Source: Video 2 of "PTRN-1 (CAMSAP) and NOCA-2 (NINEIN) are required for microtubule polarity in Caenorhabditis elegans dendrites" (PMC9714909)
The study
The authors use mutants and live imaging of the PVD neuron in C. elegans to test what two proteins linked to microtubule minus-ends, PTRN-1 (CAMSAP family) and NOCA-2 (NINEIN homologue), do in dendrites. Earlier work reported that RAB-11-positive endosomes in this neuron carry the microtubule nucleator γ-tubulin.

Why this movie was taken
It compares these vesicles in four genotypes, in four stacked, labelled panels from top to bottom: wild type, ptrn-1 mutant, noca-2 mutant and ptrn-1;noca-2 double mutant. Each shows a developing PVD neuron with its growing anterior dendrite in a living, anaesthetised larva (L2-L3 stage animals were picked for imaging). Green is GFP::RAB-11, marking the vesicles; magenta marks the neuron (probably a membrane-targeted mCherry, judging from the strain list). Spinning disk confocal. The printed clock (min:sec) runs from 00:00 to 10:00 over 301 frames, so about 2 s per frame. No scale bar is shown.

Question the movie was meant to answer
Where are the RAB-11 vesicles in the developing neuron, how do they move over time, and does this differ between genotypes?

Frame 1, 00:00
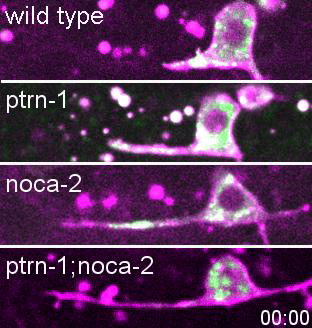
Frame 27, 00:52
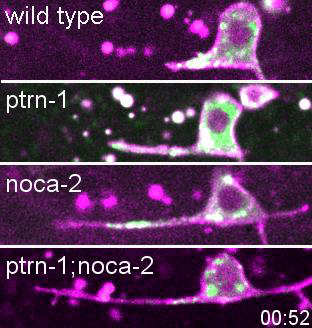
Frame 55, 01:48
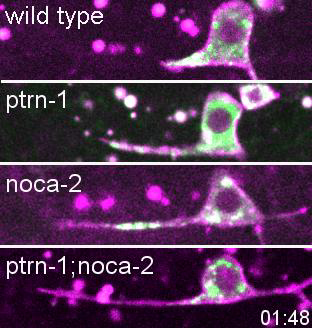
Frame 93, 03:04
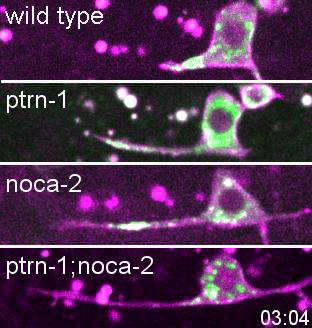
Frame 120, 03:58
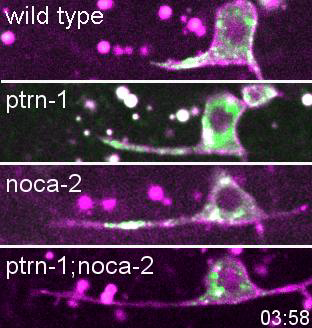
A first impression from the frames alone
The double mutant still sends RAB-11 mainly into the anterior dendrite base, although the vesicles stall there. Seen: throughout the movie puncta repeatedly occupy the proximal anterior dendrite, while the opposite process leaving the same soma shows little or no comparable RAB-11. Their reach fluctuates but always ends in the proximal part, even though the dendrite continues far beyond. Inference: the choice of entry side survives loss of both proteins, while onward transport or retention fails. The recurring limit could mark a change in track polarity, a gap between microtubules or a filter at the dendrite base. The notes treat failed delivery but not this preserved asymmetry.

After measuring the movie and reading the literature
Double-mutant vesicles enter both sides, not one
In the one filmed worm neuron lacking two microtubule proteins, vesicles crowd the first few micrometres of the front dendrite, but a few also move into the rear process, so the claimed one-sided entry is only partly there.

Two tests this claim needs could not be run: more double-mutant RAB-11 cells (only one is filmed) and RAB-11 imaged together with microtubules. Everything below describes one cell.

RAB-11 endosomes normally ride to the tip of the growing anterior PVD dendrite. Without PTRN-1 and NOCA-2 they stay in the soma (source text). The first reader proposed that anterior entry is nevertheless still chosen, because the anterior base holds vesicles and the opposite process hardly any.

The first half holds. Puncta occupy the anterior neck region in 95% of frames against 44% posteriorly, and linking gives 18 anterior and 7 posterior tracks. Anterior reach is short: 17 of 18 tracks stay within 27 px, about 3 um (scale from Fig 3D).

The second half fails. A punctum shoots outward in frames 223-225 and one apparently returns in 225-227; another moves outward in 242-247. Green doubles at the far spot while magenta falls, excluding bleed-through. Three of 7 posterior tracks lie at least 33 px out, against 1 of 18 anterior.

Evidence against my reading: only 1 of 7 long posterior tracks moves outward, one moves inward, and the far signal is mainly a few nearly static spots. Posterior traffic is sparse. The base asymmetry is robust early (12 of 12 settings) but not late (8 of 12); beyond 15 px it reverses late in 12 of 12.

The simplest account is positional: the somatic mass lies mainly anteriorly and spills into the adjoining base. This is inference; a residual polarity cue could place the mass there.

A fixed barrier is not shown, since reach varies several-fold. Lack of growing tracks is unlikely: in another double-mutant cell, comets run about 130 px into the anterior dendrite (Fig 2D). S3D shows that the double-mutant posterior dendrite is also mainly plus-end-out (mature stage), so polarity may be similar on both sides. Motor-driven entry to either is plausible but untested. Stage is a confound: this neuron has a long posterior process and side branches, wild type is a stub.

Fig 3D is this same cell and shows the base puncta without comment; 3F scores only distal or cell body. Neither the text passages nor the reviewer files searched mention posterior RAB-11. The nearest precedent I opened is the kinesin-1 mutant, with RAB-11 in the soma and occasionally a nucleator cluster in the posterior dendrite (PMC7375809). What is left as new is sparse RAB-11 movement in the posterior process of one double-mutant cell: a modest new case of a known kind.

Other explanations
1) Preserved anterior choice with failed onward transport (first reader): about 20%. For: base asymmetry >1 in all settings early, 18 vs 7 tracks. Against: posterior entry occurs; base asymmetry depends on neck placement late (8 of 12); beyond 15 px it reverses late in 12 of 12.
2) RAB-11 stops where growing microtubules end: about 5%. Against: in S1, n=1 other double-mutant cell, anterograde comets run from the neck about 130 px before a comet-poor zone. Different cell and marker; stable microtubules not seen.
3) Plus-end-out tracks on both sides allow motor-driven entry to either: about 40% as a mechanism, compatible with the best account. For: double-mutant anterior comets are anterograde, and S3C-D show mainly anterograde comets in the ptrn-1;noca-2 posterior dendrite, mature stage. Against: equal polarity alone does not explain unequal occupancy. Untested here.
4) Stage difference contributes: about 35%. This cell has a long posterior process and side branches; wild type is a stub.
5) Artefact of focus, bleed-through or saturation: about 5%. Distal green/magenta is 0.14, 3% soma saturation; neither makes moving puncta. Focus could hide early posterior vesicles.

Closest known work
PMC7375809 (opened), nearest: in unc-116/kinesin-1 mutants RAB-11.1 clusters in the soma in 71% (n=28), microtubules grow mainly plus-end-out from the soma, and occasional animals have a GIP-2 cluster in the posterior dendrite. Same: soma retention with occasional posterior localisation. Differs: other gene; posterior marker was GIP-2. Left as new: RAB-11 puncta moving in the posterior process of one ptrn-1;noca-2 cell. 
PMC9714909 (source, opened): soma retention, no comment on either base or posterior process. 
PMC7904166, PMC7159925, PMC3591006 (not opened, search abstracts only): microtubule organisation or motors and polarity; no RAB-11 side choice in the openings.

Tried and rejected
First alignment failed; the second jumped at frame 288 and was replaced. Withdrawn after track linking: a single outward posterior run in frames 107-150, and a reliable 2-3 fold base asymmetry late in the movie (it depends on neck position). The 6x-noise anterior reach early (90th percentile 43 px) includes faint static swellings at x about 140-165. noca-2 posterior process as control: diffuse green, no clear travelling puncta, but registration failed near the end (r 0.78) and stage differs. Wild type and ptrn-1 panels show no comparable posterior dendrite.

